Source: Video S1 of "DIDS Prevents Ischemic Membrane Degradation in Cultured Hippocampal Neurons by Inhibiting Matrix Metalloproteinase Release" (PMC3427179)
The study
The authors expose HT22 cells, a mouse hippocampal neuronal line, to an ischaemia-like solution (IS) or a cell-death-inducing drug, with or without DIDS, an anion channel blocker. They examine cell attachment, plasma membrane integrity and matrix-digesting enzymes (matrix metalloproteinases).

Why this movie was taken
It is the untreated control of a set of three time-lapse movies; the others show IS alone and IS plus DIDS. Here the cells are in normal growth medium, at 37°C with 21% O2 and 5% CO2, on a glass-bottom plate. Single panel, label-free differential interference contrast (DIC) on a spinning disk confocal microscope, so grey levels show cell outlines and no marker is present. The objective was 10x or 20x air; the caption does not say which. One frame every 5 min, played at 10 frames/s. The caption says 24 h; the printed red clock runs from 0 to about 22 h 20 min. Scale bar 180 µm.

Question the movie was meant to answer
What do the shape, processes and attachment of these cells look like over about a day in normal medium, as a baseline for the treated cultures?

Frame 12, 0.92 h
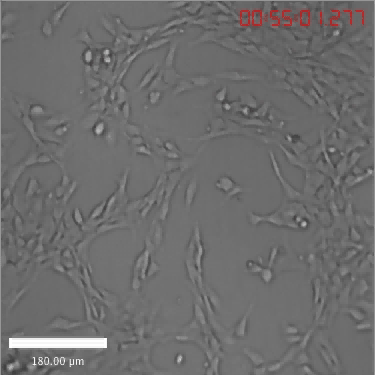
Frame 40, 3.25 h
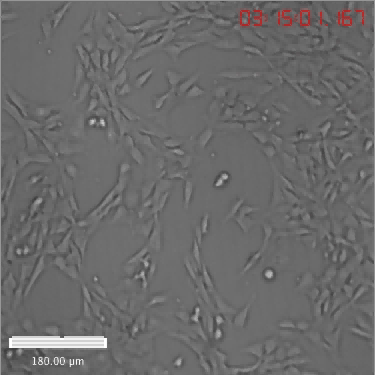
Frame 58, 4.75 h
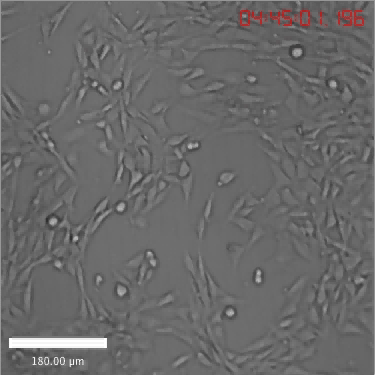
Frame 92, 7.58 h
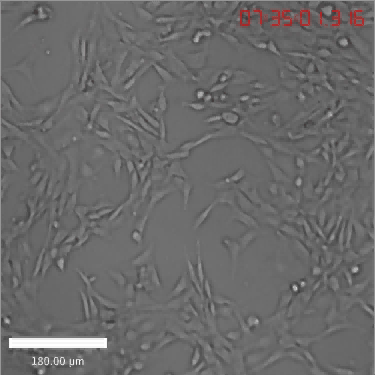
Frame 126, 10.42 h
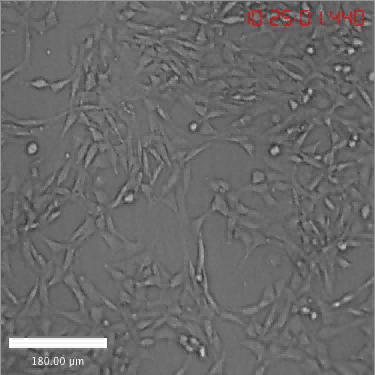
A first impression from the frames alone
A daughter pair stays round for over three hours, slides across bare glass and respreads where it meets neighbours. Seen: the pair formed by about 3.6 h stays tight and unspread, moves about 80 µm between 6.83 and 7.33 h, then flattens at the cell-covered edge and becomes two spread cells by about 8.4 h. Most other pairs spread within two hours. Inference: the pair was barely anchored and neighbours or their deposited matrix rescued adhesion. Passive drift is possible, and the order of contact and spreading is a single case. It matters because long rounding was reversible without treatment.

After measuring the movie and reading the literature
Late-spreading daughter cells moved, then flattened beside neighbours
In an untreated dish, one pair of newly divided cells stayed round for about 3.7 hours, moved about 75 µm in half an hour to the edge of the cell sheet, and began to flatten minutes after touching a spread cell, but three other isolated round cells or pairs began to flatten with no visible neighbour contact, so a need for neighbours is not shown.

What was not shown comes first. Whether neighbours control how soon daughter cells flatten could not be tested, because the movie has too few isolated pairs. A link between the moving pair and a neighbour was searched for and not found. Adhesion, matrix and force were not imaged.

What is seen is one pair. Its mother rounds alone in a gap and divides at about 3.5 h. The daughters stay tight and round until frame 82, then move 74.5 µm in 30 min to the sheet edge. They abut a spread cell at 7.25 h, change shape within 5-10 min, and are two flat cells by 8.25-8.6 h. The field did not shift, and other round cells did not move together. A still speck is weak evidence against flow, since it may be fixed to the glass.

The move implies weak anchorage, but not its cause. A spread cell's process lengthens toward the pair before the move and is shorter at frame 84, after the pair has started to move. Several steps follow that axis. Yet the tip remains about 33 µm from the pair's centre, no connecting line is detected, and the first steps and the largest step are well off axis. Active pulling and passive movement are about equally likely, 40% each.

Contact preceded flattening in this 1 pair. Three of 3 other isolated round objects that I inspected began to flatten without visible neighbour contact: one completed pair, one cell with a reversed division, and one round cell of unknown stage. Among isolated completed pairs that is 1 of 2 flattening only after contact. The sample was not random, and 5 min frames could miss fine contacts, so it weakens a requirement for neighbours without showing independence.

The same screen found no second real case: 1 true hit of 343 tracks here, 0 of 14 in IS (not a useful test) and 0 of 151 in IS+DIDS. The paper passages and Figs 1-2 do not discuss it. The nearest opened paper, PMC7614879, shows that mitotic anchorage shapes daughter respreading and that dislodged cells can respread elsewhere. What remains new is one HT22 example, cause unknown. Faster, membrane-labelled imaging of many isolated pairs, with neighbour processes cut in half of them, would decide it.

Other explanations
1. Passive movement by local flow or loss of a last attachment, then landing on a cell: 40%. For: irregular steps including a late 29 µm jump, no resolved link. Against: no coherent motion of other round objects and a long parked period. The speck is probably stuck to the glass, so its stillness does not exclude flow above the glass. 2. Own movement: 10%; the pair stays compact with no visible protrusion. 3. The timing of flattening is coincidental: 35%, not exclusive with the above; slow round cells also flatten in place. 4. Neighbour or its matrix strictly required for flattening: 10%; against, 3 of 3 isolated objects. 5. Stage drift, splice or track error: under 2%.

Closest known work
Nearest opened: PMC7614879 (passages): daughters respread along retraction fibres, and mitotic cells dislodged and replated can respread without them. Same: anchorage in mitosis shapes later spreading, and loosened cells can spread on a new place. Differs: MCF10A, no hours-long delay or move to a neighbour. PMC10104879 (passages): mitotic cells weaken matrix adhesion and strengthen adhesion to adjacent cells; force spectroscopy, mainly HeLa, mitotic not post-mitotic. PMC2711623 (passages): cells on soft gels stay rounder unless near or touching others; different substrate and not dividing cells. PMC10165398 seen as abstract only. Left as new: one HT22 example of delayed spreading plus a fast move and flattening on contact; no mechanism. Searches for towing and HT22 division found nothing close, which is weak evidence as the search covers titles and abstracts.

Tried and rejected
Field drift (none); co-motion of round objects and a speck (none); lifetime cohort (rough); screen for similar jumps (1 true of 3 hits in 343 tracks); search for a ridge joining process and pair (none in that direction); first script failed on import. Withdrawn from my first draft: the 9 µm tip gap, the preference for active pulling at 60%, and use of the cell at x245,y305 as a counterexample, since it abuts a spread cell only part of the time, shows protrusions by frame 160, and is not known to be post-mitotic.

